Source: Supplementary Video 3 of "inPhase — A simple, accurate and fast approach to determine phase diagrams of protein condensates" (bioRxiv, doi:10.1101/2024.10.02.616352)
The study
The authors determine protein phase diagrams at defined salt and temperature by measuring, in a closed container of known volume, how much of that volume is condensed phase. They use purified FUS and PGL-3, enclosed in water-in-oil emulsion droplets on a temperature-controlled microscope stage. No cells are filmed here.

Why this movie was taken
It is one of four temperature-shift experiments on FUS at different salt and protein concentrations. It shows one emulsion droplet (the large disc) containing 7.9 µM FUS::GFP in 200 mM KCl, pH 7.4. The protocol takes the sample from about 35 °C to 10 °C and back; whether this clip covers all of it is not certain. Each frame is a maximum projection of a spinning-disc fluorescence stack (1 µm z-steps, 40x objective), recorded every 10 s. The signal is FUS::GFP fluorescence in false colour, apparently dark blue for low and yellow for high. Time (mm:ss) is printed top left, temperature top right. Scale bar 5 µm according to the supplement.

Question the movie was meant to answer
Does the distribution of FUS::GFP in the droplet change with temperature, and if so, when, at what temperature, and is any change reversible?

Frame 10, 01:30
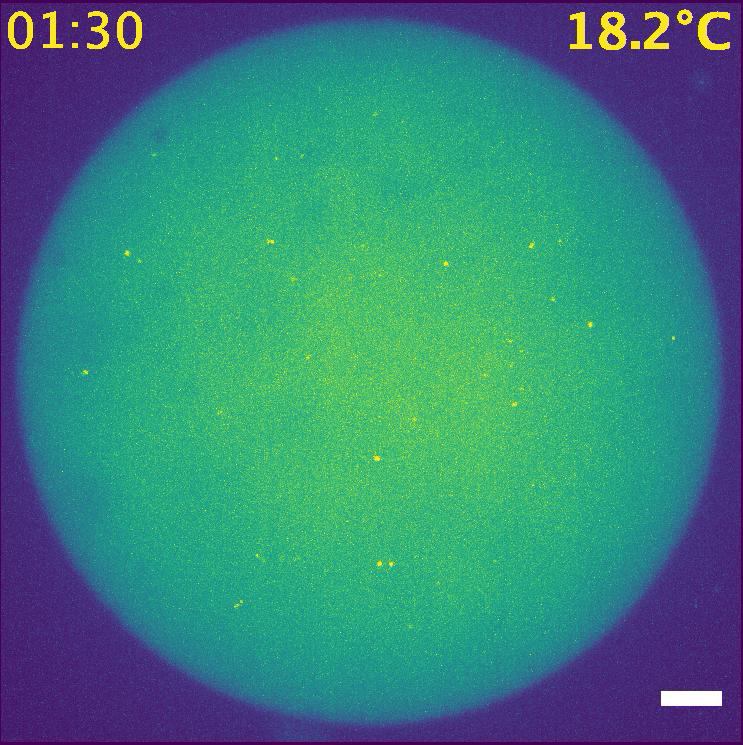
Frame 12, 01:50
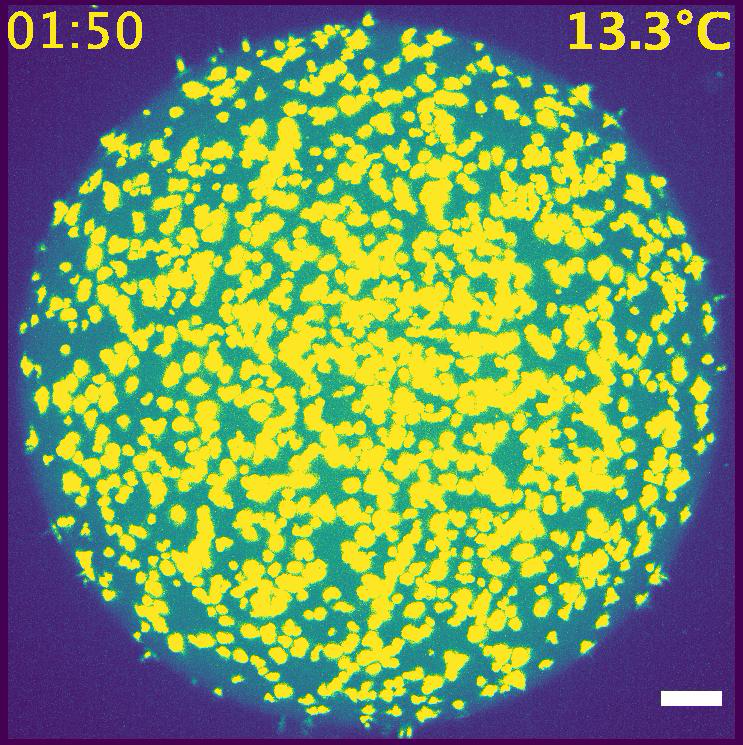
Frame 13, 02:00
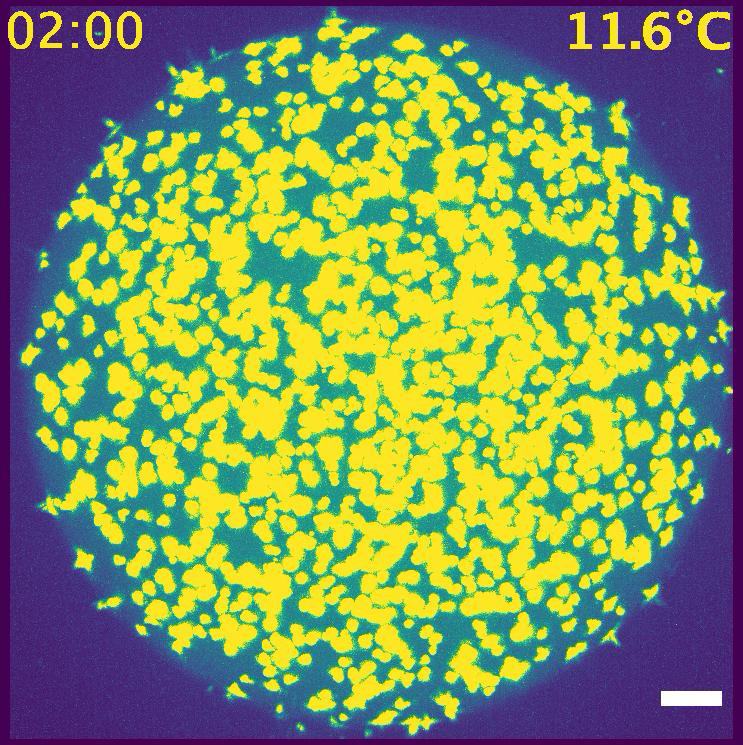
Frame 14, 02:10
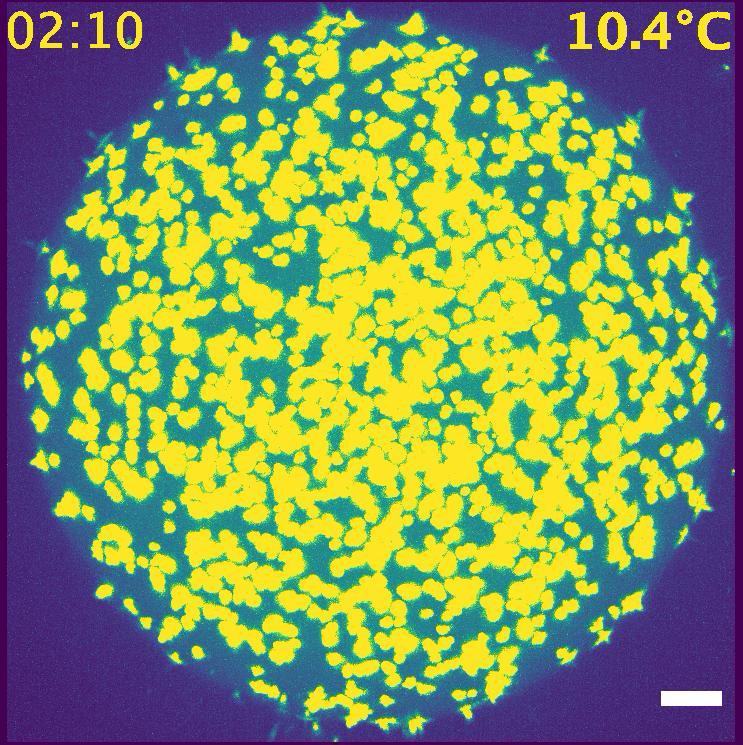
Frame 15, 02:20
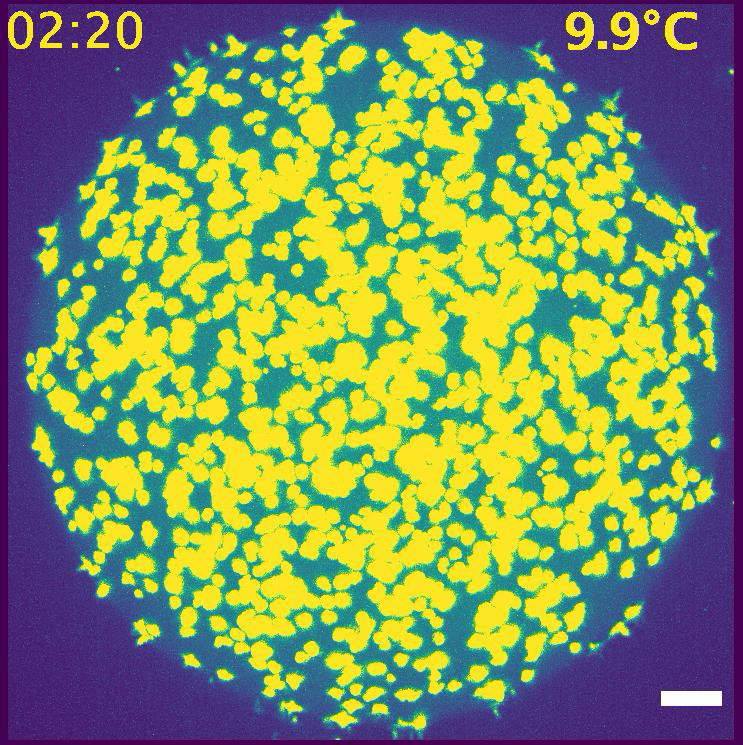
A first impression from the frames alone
Wide hysteresis in condensate number: about twenty condensates at 18.2 °C on cooling, hundreds at 18.3 °C on warming. The frames show only faint specks at 21.8 °C and about twenty at 18.2 °C on cooling, but several hundred condensates at 21.7 °C and more at 18.3 °C on warming. Known physics: phase separation by nucleation allows a metastable supercooled solution. Inference: FUS stayed supersaturated over several degrees, and most of the gap is on the nucleation side, because sub-micrometre bodies should dissolve within seconds by diffusion. If so, first appearance on cooling places the phase boundary too low, which matters directly for a phase-diagram method. Slow release on warming, or the sample trailing the sensor, could add to the gap.

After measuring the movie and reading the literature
FUS droplets form late and dissolve late
In four of four drops of FUS protein cooled and rewarmed within minutes, far more condensates were present on rewarming than on cooling at the same temperature, because the protein stays dissolved too long on the way down and some condensates outlast their predicted dissolving point on the way up.

A drop of FUS::GFP solution was cooled from 35 to 10 °C and rewarmed in about four minutes. The first reader saw few condensates at 18 °C on the way down and hundreds on the way up. That is correct: 27 spots at 18.2 °C cooling, 1040 at 18.3 °C warming, with area branches 6-13 °C apart. The gap recurs in all three companion movies, so in 4 of 4 drops, one per condition.

What could not be run comes first: no slow ramp, hold, replicate drop or independent thermometer exists. The loop is seen; its cause is inferred.

GFP brightness offers a partial thermometer, since it falls about 1.3% per degree while the drop is uniform. Best delays lie between -4.5 and +3 s, with ranges reaching 6 s, and artificial 10-20 s delays are recovered. Negative values show the model is imperfect, but a lag of many degrees is unlikely.

On cooling the solution is supersaturated. In 4 of 4 drops the dissolved signal is still 0.97-1.01 of the uniform value at 2-5 °C below the paper's boundary, where equilibrium would be 0.63-0.82; the same measure does fall to 0.91-0.93 on warming. Scarce nuclei fit the 200 and 300 mM drops, the latter going from 2 to 1018 spots between 16.3 and 13.9 °C. They do not fit the 100 mM drop, which has 102 spots at 25.6 °C and 966 at 18.5 °C.

The reader put most of the gap on nucleation because small bodies should dissolve in seconds. That is not established. In the main movie condensates outlast the boundary by 3-8 °C. Plain diffusion predicts some delay, but in 4 of 4 movies it leaves too few late bodies: 41 against 206 at 28.6 °C here, 92 against 1036 at 27.8 °C at 100 mM. This overturned my own earlier match to saturated objects only. Slow release, hardening, or a higher true boundary remain open. Remnants at 35 °C are clear in 2 of 4 drops. Individual bodies could not be followed between frames.

The methodological warning does not hold for the phase diagrams, which came from stepwise warming from 10 °C with five-minute holds and volume regression. It touches only the validation ramp, whose onset the text calls 'as expected'.

Fig 3b already plots volume and temperature over time, and the loop can be read there, undiscussed. The nearest paper opened, on γD-crystallin pressure jumps, shows different courses for formation and dissolution, with dissolution the faster. This is a new case of a known kind, of modest interest. Holds at 18-30 °C in both directions would decide it.

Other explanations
(a) Sample trailing the sensor: about 7% as main cause. GFP dims about 1.3% per °C in the uniform drop. Best lags -4.5, -3, -0.5, +3 s; upper ends of the 2xSSE ranges reach 6 s (150 and 300 mM), about 2 °C at 0.35 °C/s. Injected lags of 10 and 20 s are recovered. Against the method: negative lags are unphysical, so the linear model is imperfect; the 300 mM value moves from -3.5 to +3 s with frame choice; the 150 mM fit uses only 8 frames.
(b) Most of the gap on the nucleation side (first reader): about 20%. In the main movie the faint-object crossings lie about 5-6 °C below and 6-8 °C above the boundary; at the 5% level cooling is 7 °C low and warming about 1 °C low. The split depends on the criterion.
(c) Plain diffusion-limited dissolution alone: about 25%. My earlier agreement (183, 41, 9 vs 194, 46, 13) compared all simulated bodies with saturated objects only; against all detected spots it fails.
(d) Hardened or aggregated material: seen as remnants at 35 °C in 2 of 4 drops (about 290 and 187-270 spots), 9-16 in the main movie against 1-4 at start, 0-1 at 300 mM. Fast tail decay at 300 mM argues against it being the only cause.
(e) Fitted binodal wrong near its edge: possible; would shrink one side of the gap but widen the other.
(f) Display saturation, splicing, drift: cannot produce the dissolved-signal difference; start-to-end brightness differs by 1.5% in the main movie.

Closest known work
Nearest opened: PMC7566631 (passages read), pressure-jump kinetics of γD-crystallin. Same: formation by nucleation and growth, dissolution by a different course. Differs: pressure, another protein, 1-4 s times, and dissolution faster than formation. What is left as new is only the temperature-matched loop in full-length FUS::GFP with a late-dissolving tail.
PMC13159163 (passages read): nucleation of poly-rA condensates and voids against cooling rate. Same: supersaturation by cooling. Differs: RNA; argues condensate nucleation is easy at low interfacial tension.
PMC8811844 (passages read): FUS LC condensates trapped by cold formation, dissolved at 40 °C. Same: thermal history matters for FUS. Differs: material state, domain only, no matched-temperature loop.
Search entries only, not opened: PMC12236490 (PAR-triggered FUS condensation hysteresis, chemical memory); PMC10139993 (FUS nucleation and dissolution in cells). Undercooling in first-order phase separation is textbook knowledge.

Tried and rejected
Thermal lag as main cause: not supported. Diffusion alone as sufficient explanation of the tail: I first accepted it on a check, and the wider test in a check went against it in 4 of 4 movies. Following individual bodies to ask whether larger ones survive longer: failed, only 3-8% link between frames against 0-6% by chance, because bodies move too far in 10 s, so size-dependent survival is untested. Absolute dissolved concentration under condensates: unusable because of haze. Spot counts near 10 °C: not true counts. Checks returned no output and were replaced by 10, 18 and 22.

